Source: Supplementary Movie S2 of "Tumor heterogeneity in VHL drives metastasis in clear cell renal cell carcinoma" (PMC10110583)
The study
The authors delete the tumor suppressor gene VHL in renal cancer cell lines, including the mouse line RENCA (RC), and compare cells with and without VHL, alone and mixed, in culture and in tumors.

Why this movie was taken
It is a 3D migration assay that accompanies a flat scratch assay. Human umbilical vein endothelial cells (HUVECs, blue) form the bottom layer, Matrigel is laid over them, and tumor cells are seeded on top. RC-VHL-WT cells carry mStrawberry (red); RC-VHL-KO cells carry EGFP (green). Four 3D views: a, VHL-WT; b, VHL-KO; c, 1:1 mixture; d, the same mixture, with the tumor cells shown in the TRITC (red) channel only. Time-lapse confocal stacks of about 200 z-steps; the methods give one stack every 15 min for 48 h, but no clock is printed. The box axes carry small distance scales. The grey plane with a dotted outline is not explained.

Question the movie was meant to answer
How do tumor cells of each type, alone or mixed, behave over time in the matrix above the endothelial cells?

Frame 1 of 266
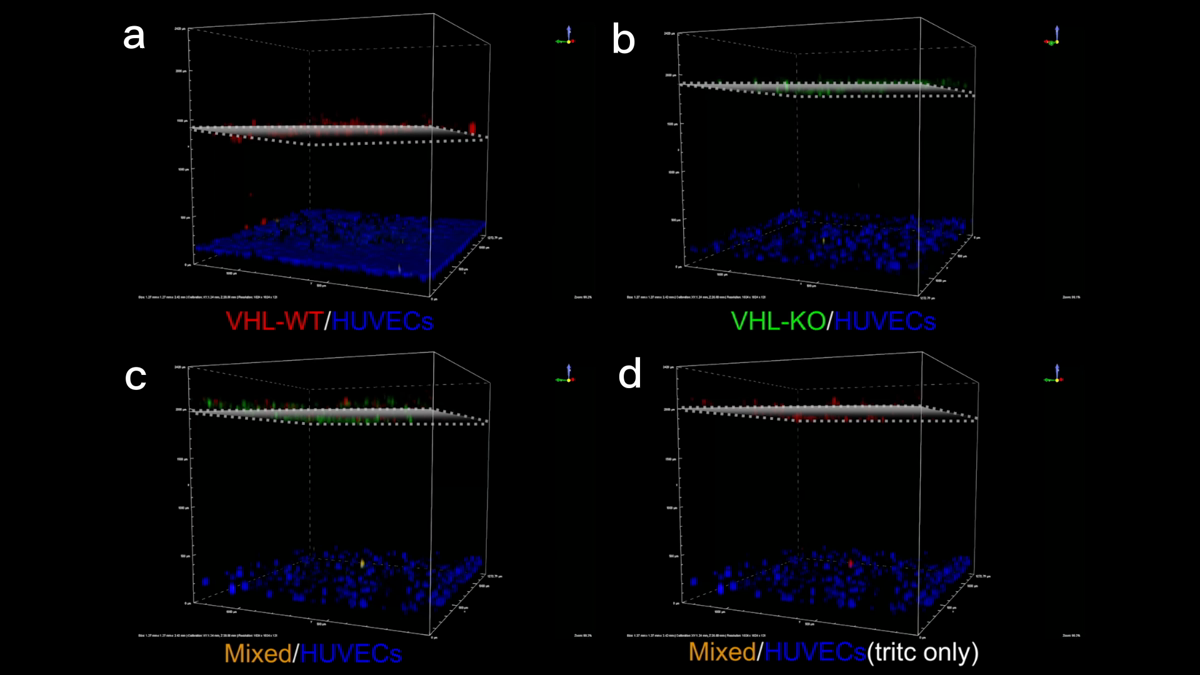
Renal tumor cells have just been placed on a basement-membrane-like gel, and to reach the endothelium below they would have to grip the Matrigel through integrins, squeeze through it or digest it, and pull themselves downward. HUVECs could guide them with secreted factors. In normal cells, VHL marks HIF-α for destruction when oxygen is present; from other work, losing VHL stabilizes HIF and switches on genes for angiogenesis, metabolism and often motility. The assay asks whether that loss changes invasion, and whether VHL-KO cells alter their VHL-WT neighbours when mixed.

Invasion has barely begun, if at all. Nearly all mStrawberry WT and EGFP KO cells lie in a thin band along the grey plane, probably the gel surface, and both types are interspersed in the mixture. The matrix beneath is almost empty, with HUVECs on the floor. A few mStrawberry-positive objects already sit low in the WT gel, and one signal positive in both channels lies among the HUVECs of the mixture; at the start these are more likely cells that slipped through during seeding, or autofluorescent debris, than migrants. The plane also stands lower over the WT gel, so its cells have less matrix to cross, and depth reached must be judged against each gel's own starting level.

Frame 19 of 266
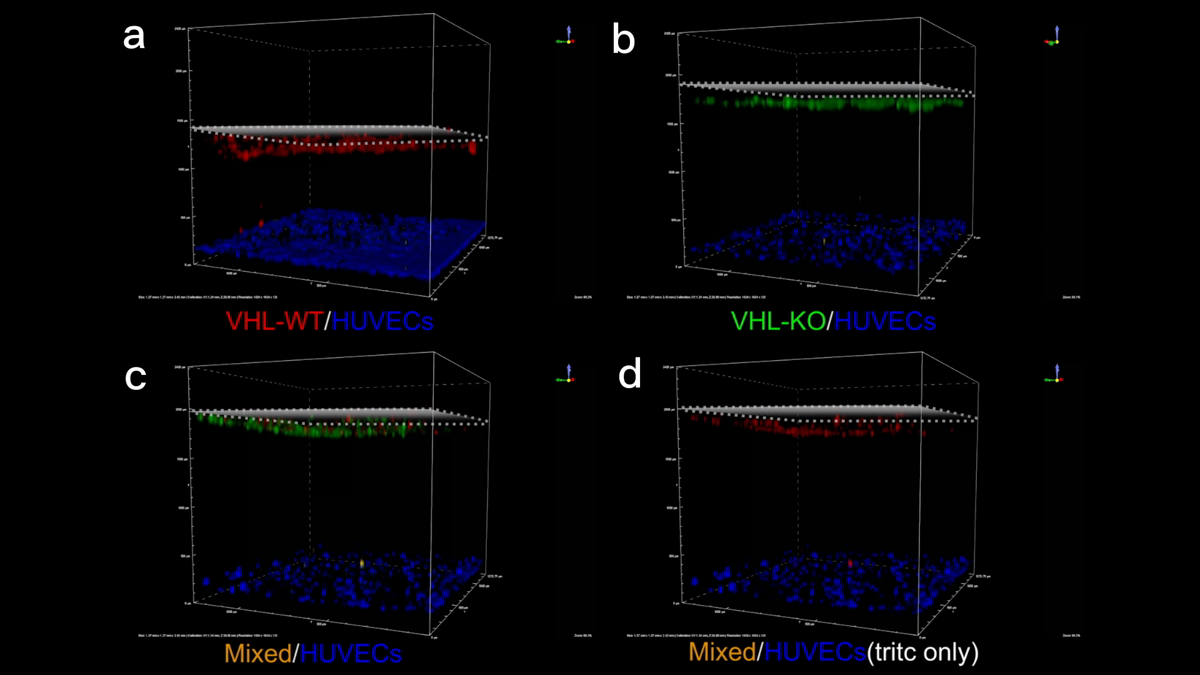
All three tumor cell populations have moved down together, leaving the grey plane, which stays fixed and so serves as a starting-level reference rather than a moving gel surface. Cells first seen above it have nearly all dropped below. VHL-WT and VHL-KO cells alone have sunk by similar amounts, and in the mixture the mStrawberry cells travel in the same band as the EGFP cells, so loss of VHL gives no clear advantage yet.

The bands descend as coherent layers, with little scatter of individual leaders. Active invasion driven by integrin traction and matrix digestion could contribute, but cells differing in VHL moving so uniformly points at least partly to passive settling, or to the Matrigel softening or sagging beneath them. The HUVEC floor holds its level, arguing against whole-stack drift. The double-positive object among the HUVECs has not moved, which supports it being debris or a stray cell.

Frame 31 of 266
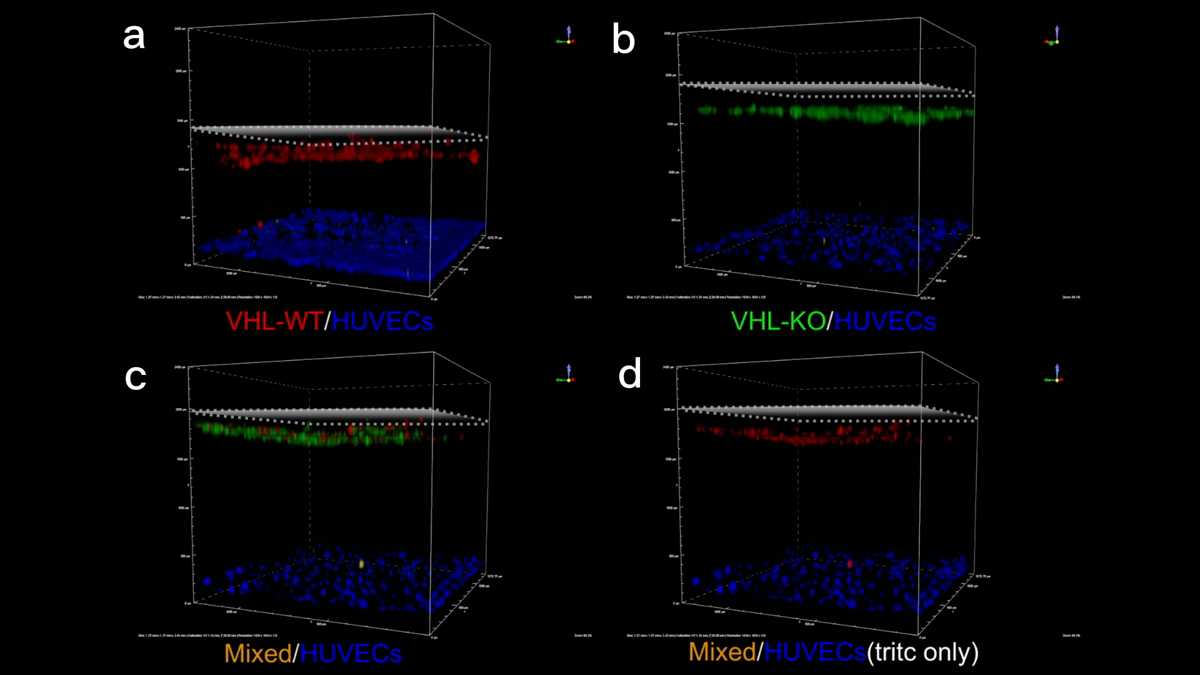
The tumor cells keep descending through the matrix as layers, at a steady pace without a sudden breakthrough, and none has crossed to the endothelium. The VHL-KO layer is now fully clear of the reference plane, having sunk by very roughly 200 µm on the axis scale since the start, slightly more than VHL-WT cells alone, some of which still lie close beneath the plane. Over this interval KO cells drop about 110 µm and WT and mixed cells about 75-95 µm. The extra KO descent could be an early effect of HIF-driven motility or matrix digestion, but the difference is small, and gel thickness or softness could produce it.

In the mixture, most mStrawberry WT cells stay within the EGFP KO band, with a few trailing along its upper edge. Their shared movement fits a common sinking gel as well as KO cells helping their neighbours, so it is not yet evidence of cooperation.

In the WT gel, the faint stray object above the HUVECs sinks only about 30 µm further and fades, after falling more than 100 µm in the previous interval, as a passively settling cell or piece of debris would when it nears the floor. The HUVEC layers show no clear response.

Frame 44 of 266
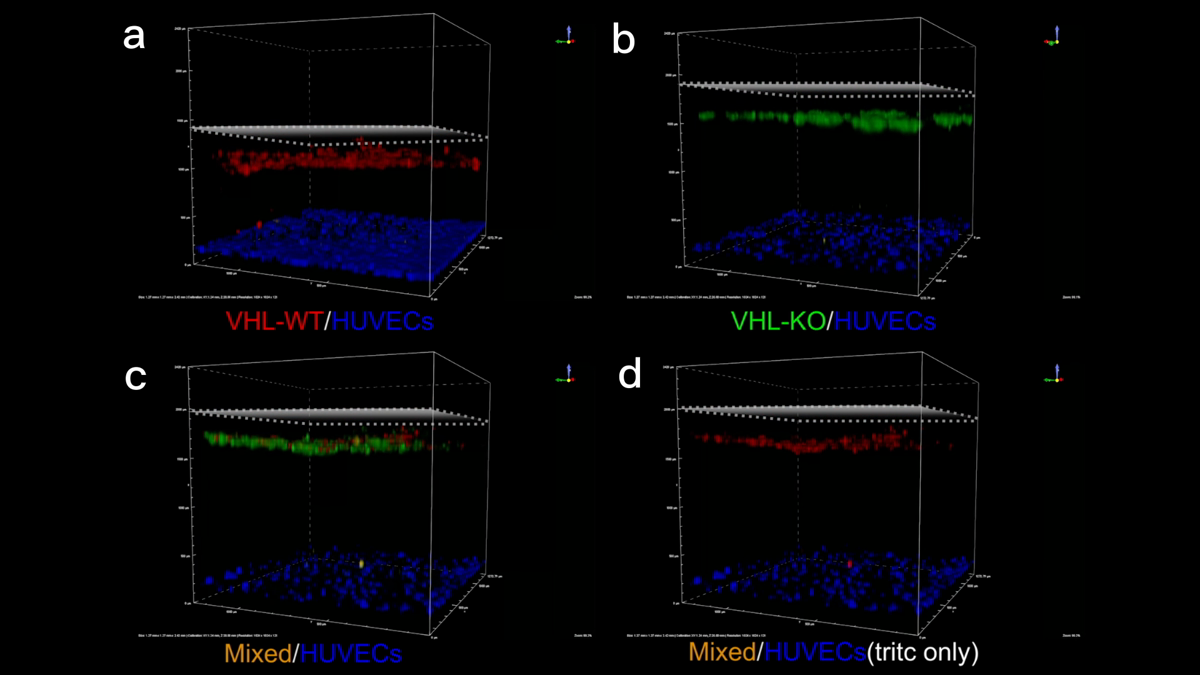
The tumor cells keep sinking as layers, and VHL-KO cells draw together within theirs, gathering into thicker patches with clearer gaps between them. The largest patch now rides roughly 60 µm below the thinner ones, a difference that was about 40 µm at the last look. Cell-cell adhesion could be pulling neighbours together, as could cells pooling in dips of a soft gel. VHL-WT cells show no such gathering: their band is as deep from top to bottom as before, with stragglers still near the plane.

The mixed layer now sinks fastest, by roughly 80-105 µm, against about 70-75 µm each for KO and WT cells alone, so loss of VHL by itself gives no advantage over this interval. The interval holds six or seven recorded stacks, under 2 h if the stated 15 min spacing holds. That is fast for whole layers burrowing through Matrigel without leaders, so gel sagging or settling probably still contributes.

Mixed WT cells descend with KO cells, a group still riding along the upper edge. The HUVECs hold their level, though individual cells shift about on the floor.

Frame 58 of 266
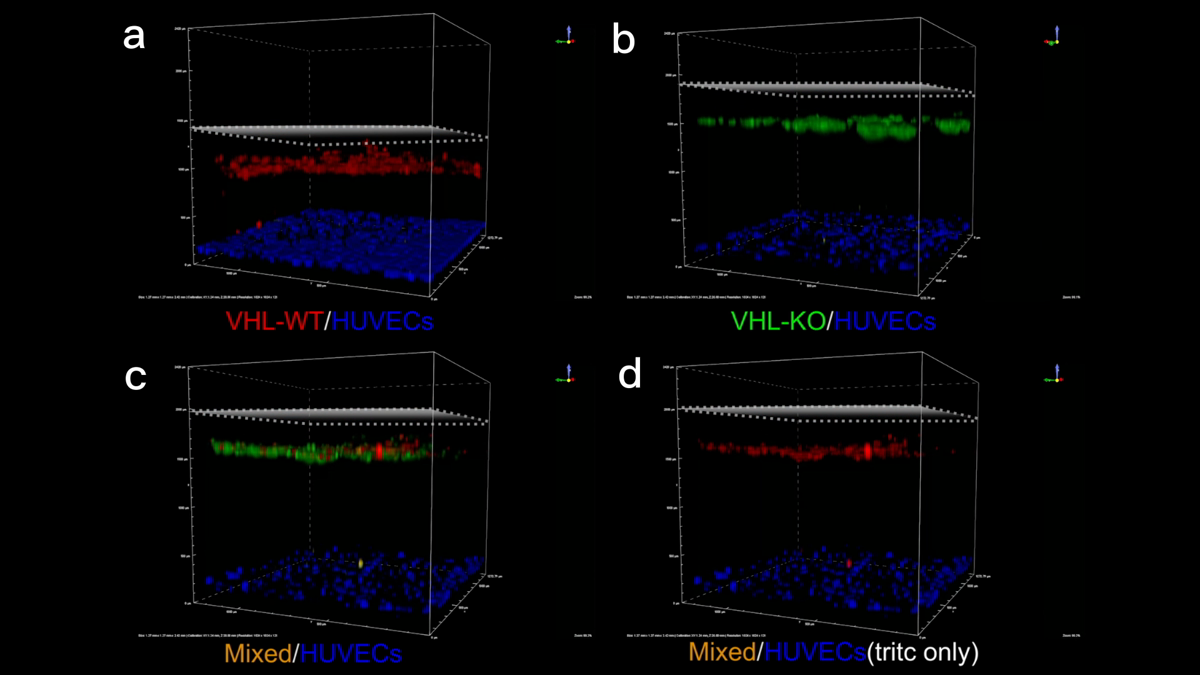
The tumor layers keep sinking, but more slowly: by the axis ticks, mixed cells drop roughly 85-90 µm, KO cells about 65 µm and WT alone about 55-60 µm, over a slightly longer interval than before. This slowing would fit a gel that is settling and firming, or cells losing traction, and still no front has broken away toward the HUVECs.

VHL-KO cells draw further into thick, smooth patches with wider gaps. From other work, RENCA cells without VHL have less E-cadherin, more N-cadherin and fewer cell-cell contacts in flat culture (PMC4928183), so if adhesion holds these patches it is probably not E-cadherin alone; growth in place or pooling in soft gel are alternatives. VHL-WT cells stay loose and spread in depth, with a dense lower tier and stragglers near the reference plane. A faint speck now lies below the WT layer, too weak to call a leader.

In the mixture, one mStrawberry spot brightens abruptly within the band late in the interval, with little EGFP. It may be a WT clump, a rounding or dying cell, or debris; it is not migrating ahead. Mixed WT cells otherwise stay with KO cells, and the whole mixed layer begins to slip sideways over a HUVEC floor that does not shift.

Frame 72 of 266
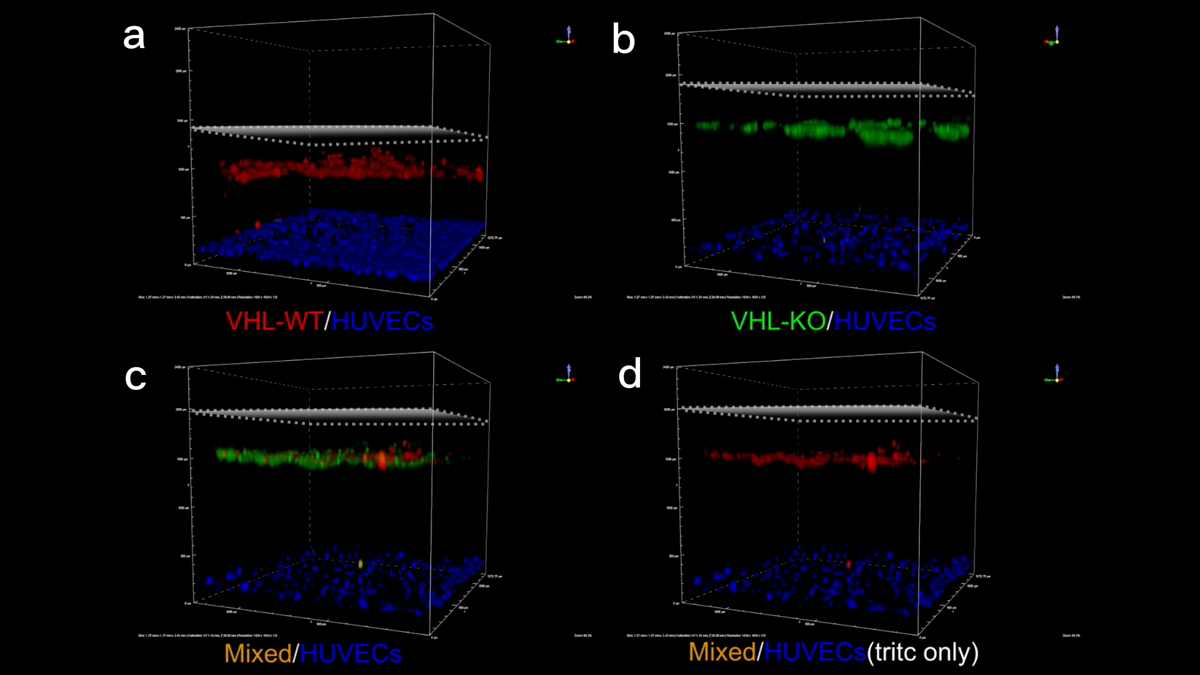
VHL-WT cells alone slow further while the other layers hold their pace. By the axis ticks, WT drops perhaps 40-45 µm, KO cells about 55 µm and mixed cells about 75 µm, although the KO and mixed views advance by one recorded stack fewer; per stack only WT is clearly slower than before. None comes near the HUVECs. A firming matrix would account for WT cells, but the other two gels show no such firming yet. WT cells losing traction, or their thinner gel settling sooner, remains possible.

The largest VHL-KO patch bulges below the thinner patches beside it and still sinks slightly faster than they do, extending a difference that opened earlier. This could be collective invasion, with joined cells pooling traction and proteases, or a heavy clump denting soft gel. VHL-WT cells alone split more clearly into a dense lower tier and a sparse upper one, without comparable thick patches.

In the mixture, the bright mStrawberry object has persisted, so it was not a passing flash. It sinks faster than the band to its lower edge and projects just beyond it, probably as a dense WT clump, though its vertical stretch may be optical blur. Other mixed WT cells keep pace with KO cells, while some still trail above. The HUVECs hold their level.

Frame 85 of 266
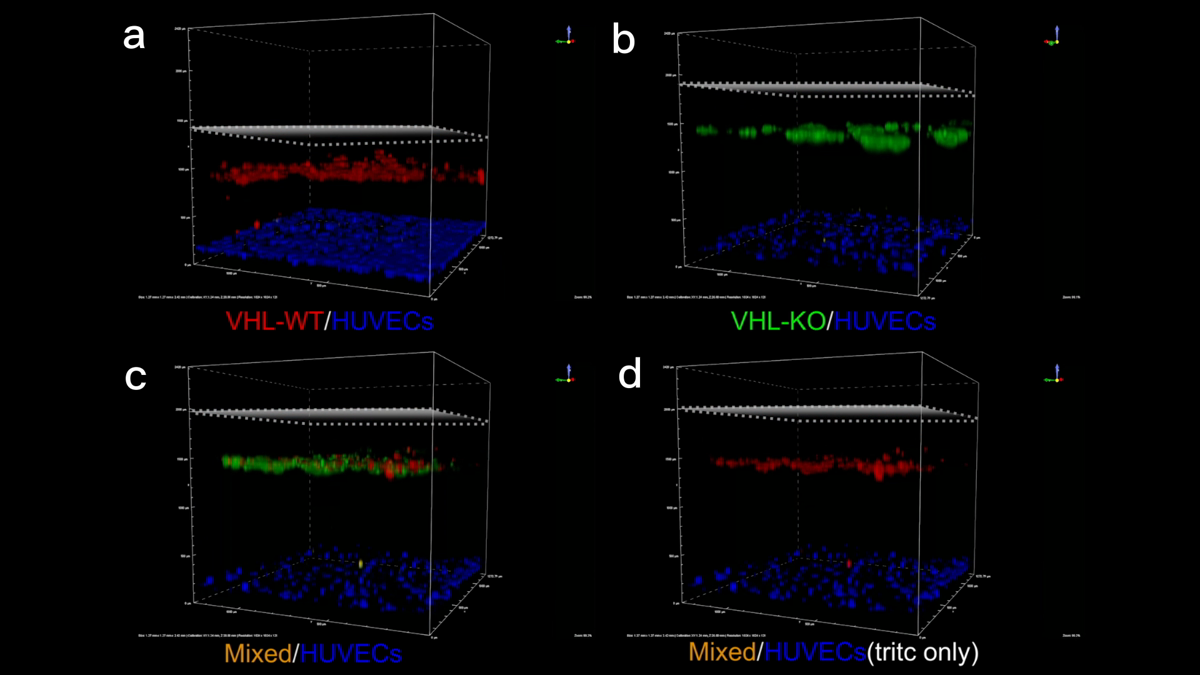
The tumor layers keep sinking, and they now differ in how well they keep going. By the axis ticks, mixed cells drop about 75-80 µm, KO cells about 50 µm and WT alone about 30 µm over the same seven recorded stacks. Set against the last interval stack for stack, the mixture barely slows, KO cells slow a little and WT cells lose about a third of their pace. Sustained traction and digestion in the mixture would fit, as would slow creep of a thicker, softer gel.

The mixed layer also slides sideways, by roughly 30 µm, as one sheet while its HUVEC floor stays put, with mStrawberry WT and EGFP KO cells moving together. That suggests cells embedded in a deforming gel, or joined to each other, rather than migrating individually.

The largest VHL-KO patch still sinks slightly ahead of its thinner neighbours, consistent with collective invasion or simple weight. VHL-WT cells alone keep a dense lower band with a few clumps standing above it.

The bright mStrawberry object dims and shortens but continues to gain on the band, and now hangs from its lower edge without breaking away. Beneath the VHL-KO cells the HUVECs begin to thin out and rearrange, while those in the other gels keep most of their coverage.

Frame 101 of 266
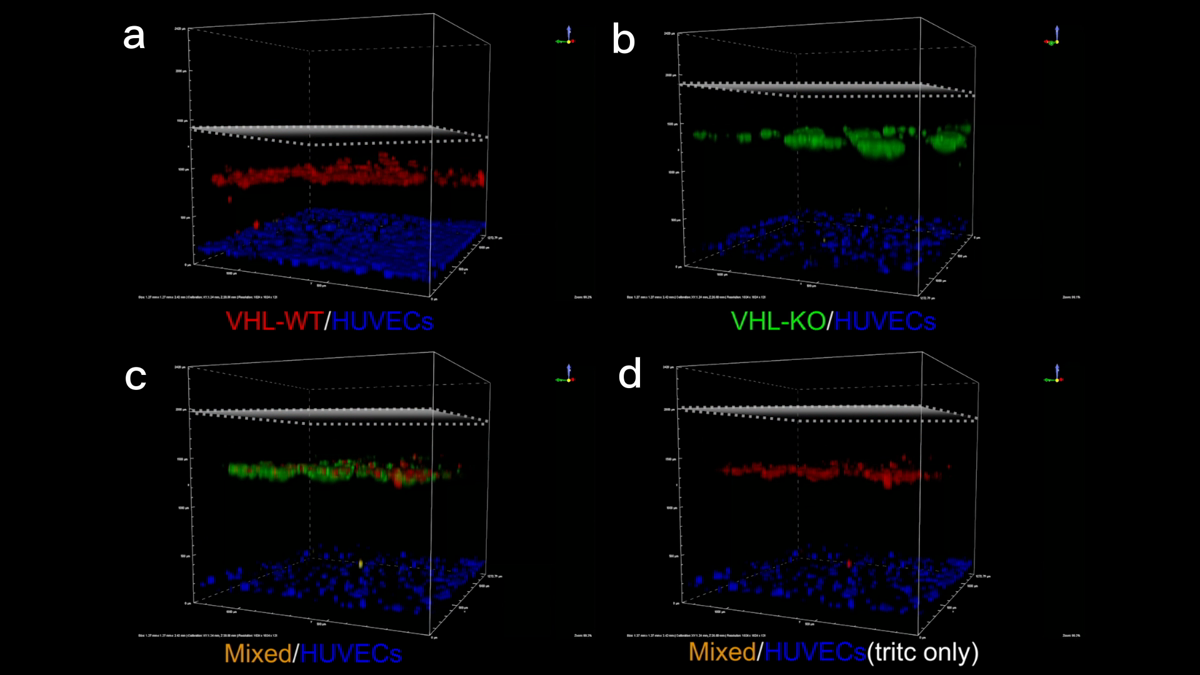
The tumor layers keep creeping down, and the mixed layer starts to take on lobes. By the axis ticks, mixed cells drop about 80 µm, KO cells about 55-60 µm and WT alone about 35-40 µm, over a slightly longer interval than before. Stack for stack the mixture eases while KO and WT cells hold nearly the same slow pace, so a gradually firming or compacting gel is plausible alongside continued traction.

The mixed sheet thickens into about three downward bulges containing both mStrawberry WT and EGFP KO cells. The bright WT object forms the tip of the deepest, and a few cells lag above. The sheet again slides sideways as well as down, carrying both cell types together over an unshifted HUVEC floor, as expected if the surrounding matrix is deforming. The mixture's greater drop could also reflect cooperation, but its separate gel is an equally good explanation.

The largest VHL-KO patch gains only slightly on its small neighbours, and small KO clusters now stand apart above the patches. Joined cells invading faster, or simply weighing more, would both fit.

The speck beneath the WT layer brightens but barely descends, so it is not behaving as a fast leader. HUVECs beneath the KO cells thin a little further and rearrange, without rising toward the tumor cells.

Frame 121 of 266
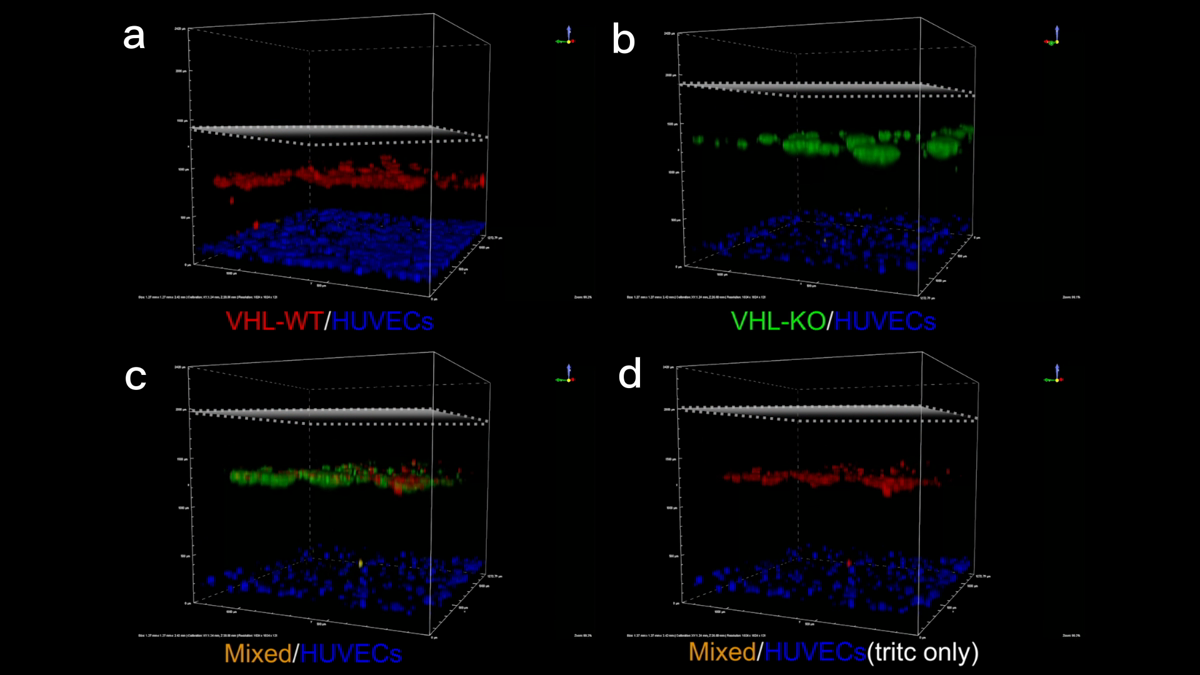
The tumor cells keep sinking slowly while the lobes of the mixed layer deepen and thicken, with thin stretches between them. mStrawberry WT and EGFP KO cells share these lobes, so the two types are probably adhering and compacting together, although cells pooling in dips of a deforming gel would look similar. A few small cells and clumps of both types lag above and stand out more as the lobes descend. The sideways slide of the mixed sheet has stopped, so the descent no longer depends on it.

VHL-WT cells alone form no comparable lobes: their band keeps a nearly level lower edge with a few clumps above it. VHL-KO patches remain thicker and smoother, and small KO clusters stay behind above them too.

By the axis ticks, mixed cells drop roughly 65 µm, KO cells 55-60 µm and WT alone about 30-35 µm over a longer interval. Stack for stack the mixture slows most clearly, consistent with matrix firming or weakening traction. No leader separates toward the HUVECs, which stay in place, and the speck beneath WT barely descends.

